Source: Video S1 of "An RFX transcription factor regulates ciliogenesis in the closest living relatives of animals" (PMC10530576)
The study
The authors work with the choanoflagellate Salpingoeca rosetta, whose cells carry a single apical cilium surrounded by a collar of microvilli. They use CRISPR to put early stop codons in genes for RFX and FoxJ1 transcription factors, and compare edited and wild-type cells after the cilium is removed.

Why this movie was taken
It is the first of two examples of the wild-type (cRFXa WT) comparison. Slow swimmer cells, grown with the prey bacterium Echinicola pacifica, were treated with 10% glycerol at −20°C for 7 min to sever the cilium, then stuck to a poly-D-lysine-coated dish. Single panel, label-free differential interference contrast (DIC), 100× oil objective; grey levels report no marker. One frame every 30 s for 60 min after cilium loss; the clock is mm:ss and appears to return to 00:00 at 60 min. Stacks of 10 planes over 10 µm were acquired; how they were reduced to this view is not stated. The cell may shift position. Scale bar 5 µm.

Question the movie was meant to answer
What happens at the apical end of a wild-type cell in the hour after its cilium is removed, and when?

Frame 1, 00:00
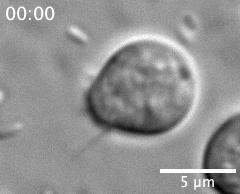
The subject is a single *Salpingoeca rosetta* cell that has just lost its cilium. Normally one apical cilium, built on a basal body and ringed by an actin-filled microvillar collar, beats to propel the swimmer and draw bacteria onto the collar, where they are captured and engulfed. Severing with cold glycerol should take off the axoneme but leave the basal body. In the green alga *Chlamydomonas*, regrowth then draws on tubulin and other ciliary proteins, carried to the tip by intraflagellar transport, from existing pools and new gene expression (PMC11169674). The experiment asks whether and when this wild-type cell rebuilds its cilium, as a reference for cells lacking the edited transcription factors.

Now the cell has no recognisable long cilium. Its body, about 7 by 6 µm, is smoothly bounded and full of granules and vesicles, suggesting that it survived the treatment intact. It narrows toward one end, probably the apical pole, but no organised collar is resolved there. One faint, straight process about 3 µm long leaves the edge of that end; it is so thin that a microvillus or filopodium seems likelier than a ciliary remnant, though a single still cannot settle this. Rod-shaped prey bacteria lie nearby, and a second cell sits alongside.

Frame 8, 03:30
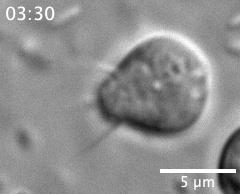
The cell shows no new cilium yet, but its apical end is becoming better defined. Over these minutes the flank beside the thin process changes from nearly straight to gently indented, so the apical dome stands out from the rounder cell body. This could be the actin cortex regaining its polarised shape after the cold glycerol shock, though a slight roll of the cell would look similar.

The process keeps its base at that indentation and stays roughly 3–4 µm long, with no steady growth. A second fine process becomes clear on the opposite flank at 03:00 and is only a short stub at 03:30, probably because it leaves focus. Paired around the dome, they look like microvilli on two sides of the collar, which strengthens the earlier reading against a ciliary remnant. At least part of the collar therefore probably survived.

Granules and vesicles keep rearranging in the cytoplasm, consistent with a living cell. Any supply of material to the basal body would be invisible in DIC.

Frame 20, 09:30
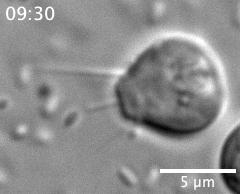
The cell has probably begun rebuilding its cilium: a single fine process now leaves the middle of the apical surface, between the two flanking collar processes, where the basal body should lie. It is a stub of about 1 µm from 04:30 to 06:30, then reaches about 1.3 µm at 07:30 and 2 µm at 09:30. A faint speck before the apex at 03:30 may already have been its tip, so my "no new cilium yet" may have been too firm.

Growth from the surviving basal body, with tubulin probably drawn first from an existing pool, would explain this early start. Tilt or focus could distort the length, but the central position and overall lengthening favour a cilium over a microvillus.

The apex also flattens from a dome into a blunt platform within the collar, perhaps through cortical actin remodelling. The flanking processes, one now about 5 µm long, keep their bases at its edges, supporting a surviving collar; one fades by 09:30, probably from defocus.

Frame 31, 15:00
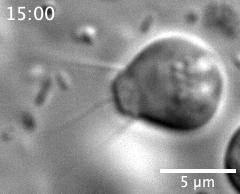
The cell is clearly regrowing its cilium, and elongation is steady rather than tentative. The central process lengthens from about 2 µm at 09:30 to 2.4 µm at 10:30, 3 µm at 12:00, 4 µm by 13:00–14:00 and nearly 5 µm at 14:30–15:00, roughly 0.5 µm per minute. That is faster than the first stub, which took about 5 min to go from 1 to 2 µm. In *Chlamydomonas*, intraflagellar transport delivers tubulin to the growing tip, and growth slows as the flagellum nears full length (PMC9891718). The same delivery is probably happening here, though DIC cannot show it, and no slowing is visible yet. The tip is faint and a blurred object changes the local contrast at 15:00, so single lengths are uncertain by about half a micrometre.

The cilium stays straight but changes angle by up to about 20° around a fixed base, while the flanking processes hold their directions more closely. This strengthens its identification as a separate structure from the collar. The swings could be weak motility or passive movement; 30 s sampling cannot show a beat. The lower collar process is visible again by 10:30, confirming that its earlier fading was defocus.

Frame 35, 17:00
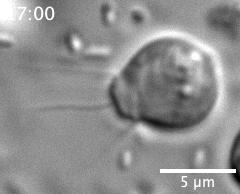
The cilium is still elongating and now moves much more freely. From nearly 5 µm at 15:00 it reaches about 5.2 µm at 15:30 and 6 µm at 16:00, then appears only about 4 µm long at 16:30 and 5 µm at 17:00. The apparent shortening is more likely tilt or a faint tip leaving focus than disassembly. From 09:30 to 16:00 the mean rate is about 0.5–0.6 µm per minute, with no sign yet of slowing toward a final length.

Between 16:30 and 17:00 the cilium pivots by about 40° around its fixed base, twice the earlier swing, and at 17:00 it is slightly wavy rather than straight. This could mean that dynein-driven bending is starting in the new axoneme. Passive bending by fluid flow would look similar, and 30 s sampling cannot resolve a beat.

The flanking processes keep their bases. At 17:00 one side shows several faint, nearly parallel lines, possibly neighbouring collar microvilli entering focus or one that moved during acquisition.

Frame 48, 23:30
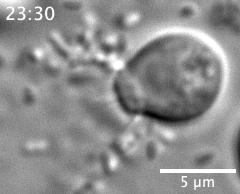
The regrown cilium has probably begun to beat and restored the feeding current, because prey bacteria now gather on the collar. At 17:00 only a few lie near the apex. From 18:00 they collect along one flank, from 20:00 along the other as well, and by 23:30 roughly ten and six, respectively, form two diverging rows along the lines of the flanking processes. The rest of the cell surface stays mostly clear, which argues against general stickiness, though drift and adhesion to the collar could contribute.

The cilium changes from one sharp line to faint double or curved lines at 18:00–19:00, then indistinct streaks, as expected if it moves during acquisition. This supports the bending suspected at 17:00, but its length can no longer be measured.

The rows also show that the collar survived as a working filter. Bacteria reach its base, where *S. rosetta* is known to engulf prey, but no uptake is visible here.

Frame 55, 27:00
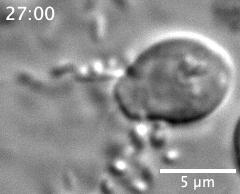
The cell continues to hold prey against its collar, consistent with a feeding current kept up by a beating cilium. Both rows persist, but individual bacteria change position every 30 s, so many are loosely held or still arriving and leaving. The cilium cannot be traced. Faint streaks ahead of the apex, clearest at 24:30, fit either a moving cilium or collar microvilli, so beating remains an inference.

One row thins from a broad cluster to roughly five bacteria nearly in single file by 27:00, now swung more in line with the cell's long axis. The collar may have shifted or the cell rolled slightly, while lost bacteria may have detached, left focus or been eaten.

The blunt apical platform is set off from the rest of the body by a light band between the two collar bases, strong at 24:00–25:00 and fading by 27:00. It is probably the neck where the collar inserts, passing through focus. At one end of it a small dark spot appears at the cell margin by 25:30 and persists to 27:00, next to closely packed prey. *S. rosetta* engulfs bacteria within about 0.7 µm of the collar base (PMC4012994), so this could be an early phagocytic cup, but an overlying bacterium or membrane fold would look similar. No bacterium can be followed inside.

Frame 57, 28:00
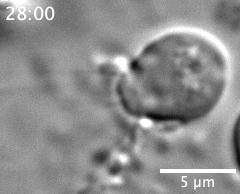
The cell keeps prey at the base of its collar while the bacteria farther out disperse or leave focus. The thinner row drops from about five bodies to one or two beside the apical notch, and the opposite group breaks up, leaving one bright body against the flank and a looser cluster about 3 µm away. Loss this fast across both rows is more likely release, flow or a focus shift than mass ingestion.

At the notch, the dark spot lengthens into a short inward streak at 27:30, then is compact again at 28:00, still beside a bright, bacterium-like body. Its persistence makes a local membrane infolding, perhaps a phagocytic cup, somewhat likelier, but uptake is not shown. A small, thinly outlined oval against the other flank could be a membrane extension or a flattened bacterium.

The body rounds slightly, from about 7.7 to 7.2 µm long, mostly after 27:30, through cortical contraction or a roll. The cilium cannot be traced, so continued beating remains inferred.

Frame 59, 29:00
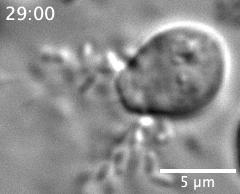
The collar is again lined with prey along both sides, so the feeding system is still capturing or holding bacteria. By 28:30 four or five bodies stand nearly in single file out from one flank. By 29:00 that file has broadened into a looser fan, and the opposite row reaches about 5 µm beyond the apex. Such a quick return suggests that much of the dispersal at 28:00 was prey leaving focus, though recapture by a ciliary current could contribute. The cilium itself remains untraceable.

One bright body at each side of the collar base stays put while the prey farther out rearrange. These could be bacteria held near the site where *S. rosetta* engulfs them, or the collar base itself seen edge-on, since one side was already bright there at 18:30, before bacteria lined that flank. Nothing is seen entering the cell.

The dark spot at the notch largely vanishes at 28:30 and returns at 29:00, which weakens my phagocytic-cup reading. The thin oval on the other flank is also gone, making a lasting membrane extension less likely. The body remains about as long as at 28:00, so the rounding has not continued.

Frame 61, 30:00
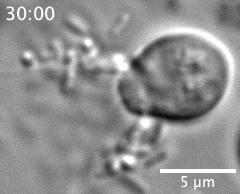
The neck that sets the cell's apical end off from the body comes back into view. At 29:30 the outline dips at both flanks, and by 30:00 a shallow waist and a faint light band again separate a small apical cap, as they did at 24:00–25:00. At one notch, the dark spot extends about 1 µm inward along this boundary. A boundary that involves both flanks and returns in the same place fits a standing furrow at the collar base, exposed by a small roll or focus shift, better than a single phagocytic cup. An actomyosin-supported constriction remains possible.

The two bright bodies sit at the ends of this waist and barely move while other prey rearrange, so they are more likely collar bases seen edge-on than bacteria.

Bacteria still line both flanks, one row now reaching about 6 µm beyond the apex, while the space between stays nearly empty. This is what capture on the collar's outer surface would produce, with water drawn through by a beating cilium, but the cilium remains untraceable and no uptake is visible.

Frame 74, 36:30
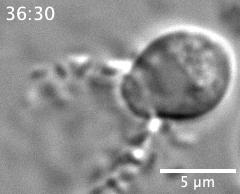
The cell keeps its collar loaded with prey, and there are new hints of the cilium that should be drawing them in. Both rows persist while their members change: the denser one spreads into a broad cluster at 32:00–33:00, then narrows to a file extending more than 5 µm from the cell by 36:30. This turnover suggests continued capture and loss. At 30:30 a fine line lies about 6–8 µm ahead of the apex, beyond a short line leaving the apical surface, and short lines leave that surface again at 33:30, 34:30 and 35:30, between the rows, where a cilium should be. They are untraceable at 36:30, so they fit intermittent glimpses of a moving cilium that may already be longer than at 16:00, though collar microvilli remain possible.

The apical cap persists without deepening, and the dark notch repeatedly fades and returns, as a standing collar-base furrow moving slightly in and out of focus would do.

Inside, a smooth central region stands out from granular basal cytoplasm, sharply bounded by 34:30. A rounded body already lay there at 14:30–23:00. It is probably the nucleus, which is prominent and central in *S. rosetta*, with food vacuoles at the base (PMC6481868). No bacterium is seen entering.

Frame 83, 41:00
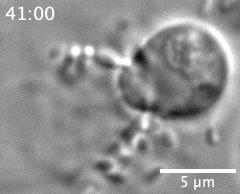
The cell keeps feeding from its collar, with prey still lining both flanks and still turning over. One file stretches to about 7–8 µm at 38:00, then shortens to about 4 µm by 40:00–41:00; the other broadens into a loose cluster of roughly eight bacteria. Opposite changes on the two sides suggest local capture and release rather than a whole-field focus shift alone. Between the rows, faint lines recur ahead of the apex, notably at 39:30 and 41:00, as a moving cilium could produce, but its length and beat cannot be read.

By 41:00 the flattened shoulder behind one notch has become convex, so the apical cap stands out more sharply. Cortical relaxation or a roll could do this; the dark notch, also strong at 38:00, still comes and goes.

The granular region looks more rounded, with ring-like contours, while the smooth region loses its sharp border. The granules are probably clustered food vacuoles, but my identification of the smooth region as the nucleus is now less secure. No uptake is visible.

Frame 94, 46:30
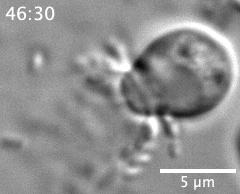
The cell keeps trapping prey on its collar, but its hold on them loosens. By 43:00 bacteria pack into a nearly single file along each flank, extending about 5 µm. One file shortens and breaks into a loose fan from 44:00. The other thins and regroups, still standing as a compact file about 5 µm long at 45:00, and loosens only by 46:00–46:30, when isolated bacteria also lie well ahead of the apex. Because the flanks change at different times, local release or flow on each side explains this better than a single focus shift; no uptake is visible. Faint oblique bands ahead of the apex at 44:30 and 46:30 could be the moving cilium or collar microvilli, so beating remains inferred.

The smooth region regains a rounded border by 46:30, between the apical cap and the granular basal cytoplasm. Its return in the same place supports a nucleus again. Two dark bodies among the granules, traceable over several frames, are probably food vacuoles. The shoulder that bulged at 41:00 has flattened again, so that change was reversible, perhaps a small roll, rather than lasting cortical relaxation.

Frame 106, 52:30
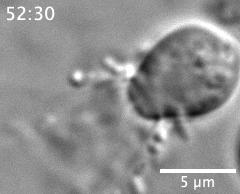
The cell recovers its prey load and then thins it again, so the loosening at 46:30 was not a lasting loss of capture. Bacteria repack into files along both flanks by 48:30, about 4–5 µm long, and remain through 51:30. By 52:30 one flank holds only a few bodies near its base and the other a short, broken row. Local currents, detachment or a focus change could each do this; no uptake is visible.

Fine lines now appear well ahead of the apex in many frames, at 47:30, 49:00, 49:30, 51:00 and 51:30, with a different slope or position each time. The clearest, at 49:00, is straight and runs from about 4.5 to more than 8 µm out, where it leaves the view; the one at 51:30 is gently curved. They are probably the distal part of a long, moving cilium, but none can be traced to the apical surface.

From 50:30 a dark line runs inward from the notch alongside the light band behind the apical cap, strongest at 51:30. By 52:30 it has faded, the body looks more tapered and the nuclear border is lost. A slight roll or basalward shift explains these changes together better than active constriction, supporting a standing furrow.

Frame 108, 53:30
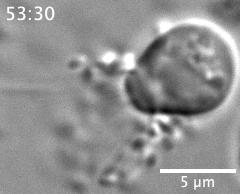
The cell is holding a fuller prey load again, and there is now better evidence of a long cilium ahead of it. Fine lines lie beyond the apex in all three frames but in different places: oblique at 52:30, then nearly in line with the apical surface. At 53:30 the line is straight and points back toward the apex, from about 4 to more than 8 µm away. A long axoneme caught at different positions explains this better than microvilli, given the distance. The link to the cell is still unseen, so length and beat cannot be read.

On one flank, rods stack side by side at 53:00 and become a cluster of about eight bodies by 53:30; a short file reforms on the other. A feeding current could resupply them, though focus also changes.

The cap's light inner band and the rounded smooth region, probably the nucleus, return, and the body looks rounder without shortening. The taper at 52:30 was therefore probably a roll or focus effect. No uptake is visible.

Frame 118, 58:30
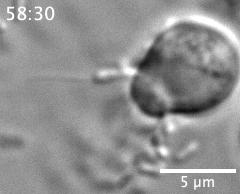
The cell nears the end of the hour still holding prey on its collar, with its clearest sign of a long regrown cilium. At 54:00 and 54:30 a nearly straight line runs ahead of the apex to more than 8 µm, where it leaves the view. At 57:00 it is gently bent, and at 57:30 a nearly straight line runs between the prey rows from about 1.5 to 7 µm out, almost closing the gap to the apical surface. A line that recurs in most frames on a slightly different course fits a moving axoneme at least 8 µm long, longer than the 6 µm reached at 16:00, though beat and full length remain unreadable.

At 58:30 the fine line instead continues one prey row, reaching about 7 µm from the cell, much as a line at 56:30 does. It may be a collar microvillus exposed as bacteria leave, so distance alone was weaker evidence for a cilium than I said at 53:30.

Rods stack side by side across the other flank at 55:00, consistent with attachment to the collar, then loosen. The first row thins to one rod plus the bright body at its base, without visible uptake. The waist and light band sharpen again at 58:30, supporting a standing furrow revealed by small rolls, although renewed contraction is possible.

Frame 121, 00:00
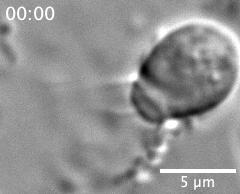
The cell reaches 60 min, when the clock resets, with a second severing neither implied nor seen. Overall, it regrew a visible central cilium within about 5 min, extended it to roughly 6 µm by 16 min and probably to at least 8 µm by the last third of the hour. From about 18–23 min, prey gathered on the collar, as a restored feeding current would produce, though a beat was never resolved.

At 59:00 a fine line arcs from about 8 µm ahead of the apex back to within 2 µm of the apical surface, where 58:30 showed a straighter one leading to a prey row. Its curve and its near connection to the middle of the apex make a flexible cilium likelier than a microvillus here. At 60:00 only short, faint lines leave the apical end. The rod on that flank stays until 59:30, then is gone without visible uptake, while the other row remains.

The cap's border sharpens progressively and the shoulder rounds, through a roll or mild cortical contraction. A pale, round body about 1 µm across persists beside the notch from 59:00, perhaps a food vacuole, although the cell's smooth, probably nuclear region fades.

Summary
A choanoflagellate feeds by beating its apical cilium, which draws water through a microvillar collar where bacteria are trapped. After severing, this *S. rosetta* cell showed no recognisable cilium, but it kept fine processes that probably belonged to the collar. A central stub was recognisable from about 04:30, with a possible speck at 03:30. The cilium reached about 2 µm by 09:30, 4 µm by 13:00–14:00, nearly 5 µm by 15:00 and 6 µm at 16:00. Growth from a surviving basal body, fed by intraflagellar transport, is the likely mechanism, but DIC cannot show it. By 17:00 the cilium pivoted more widely and looked slightly wavy; at 18:00–19:00 it blurred into faint double or curved lines. Prey then gathered along both collar flanks by 23:30 and came and went until 60 min, as a restored feeding current would produce. From about 47:30 a fine line recurred ahead of the apex, reaching more than 8 µm, probably the far part of the regrown cilium. Drift and adhesion could contribute to the prey rows, and neither beating nor ingestion was resolved. Changes in cell outline were mostly compatible with small rolls or focus shifts.

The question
The movie answers partly: clearly that a cilium regrows and roughly when, less clearly how it finishes. The wild-type cell starts a new cilium within about 5 min, adds only about 1 µm over the next 5 min, then extends it at roughly 0.5–0.6 µm per minute between 09:30 and 16:00. Frames from 04:30 to 17:00 show this best; at 16:00 a thin line of about 6 µm leaves the apical surface. Later lines at 49:00, 54:00–54:30, 57:30 and 59:00 suggest a cilium of at least 8 µm, but they are faint or not joined to the cell, so final length and the end of growth are unknown. Recovery of beating is inferred from blur and prey. The second wild-type movie agrees: a stub by about 06:30, about 4 µm at 18:30 and about 8 µm at 31:30, still joined to the cell. Two edited cells filmed the same way lag: one has only a short stub until about 33 min and reaches about 5 µm at 60 min, the other is only about 2 µm long at 53:30. Four cells are too few for rates, but they make the early start here look like a wild-type property.

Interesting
1. Prey gather from about 18:00, soon after the cilium reaches 5–6 µm, so feeding may resume before regrowth is complete. In the second wild-type cell a cluster forms at one flank only from about 31 min, when its cilium is about 8 µm. Moderate confidence in the timing, low in the cause. High-speed imaging with tracer beads, and cells with a blocked beat, would separate flow from adhesion.

2. Flanking processes persist from the start, one lengthening from about 3 to 5 µm by 09:30. The collar probably survives severing, since the other cells also show such processes in their first frame, about 5 µm long in one; it may also partly regrow here. Good confidence that collar remains; low that it grows, since focus alters length. Live actin labelling before and after severing, with and without an actin inhibitor, would test this.

3. An apical cap is set off from the body by a neck that is discernible by about 13:30–17:00, marked by a light band at 24:00–25:00, again from 30:00, and sharp at 60:00. It is probably a standing furrow at the collar base coming in and out of focus, because it returns in the same place and a similar neck is seen in the other cells; an actomyosin constriction is not excluded. Moderate to good confidence in the structure, low in active contraction. Membrane and myosin labelling, myosin inhibition and uncut controls could distinguish them.

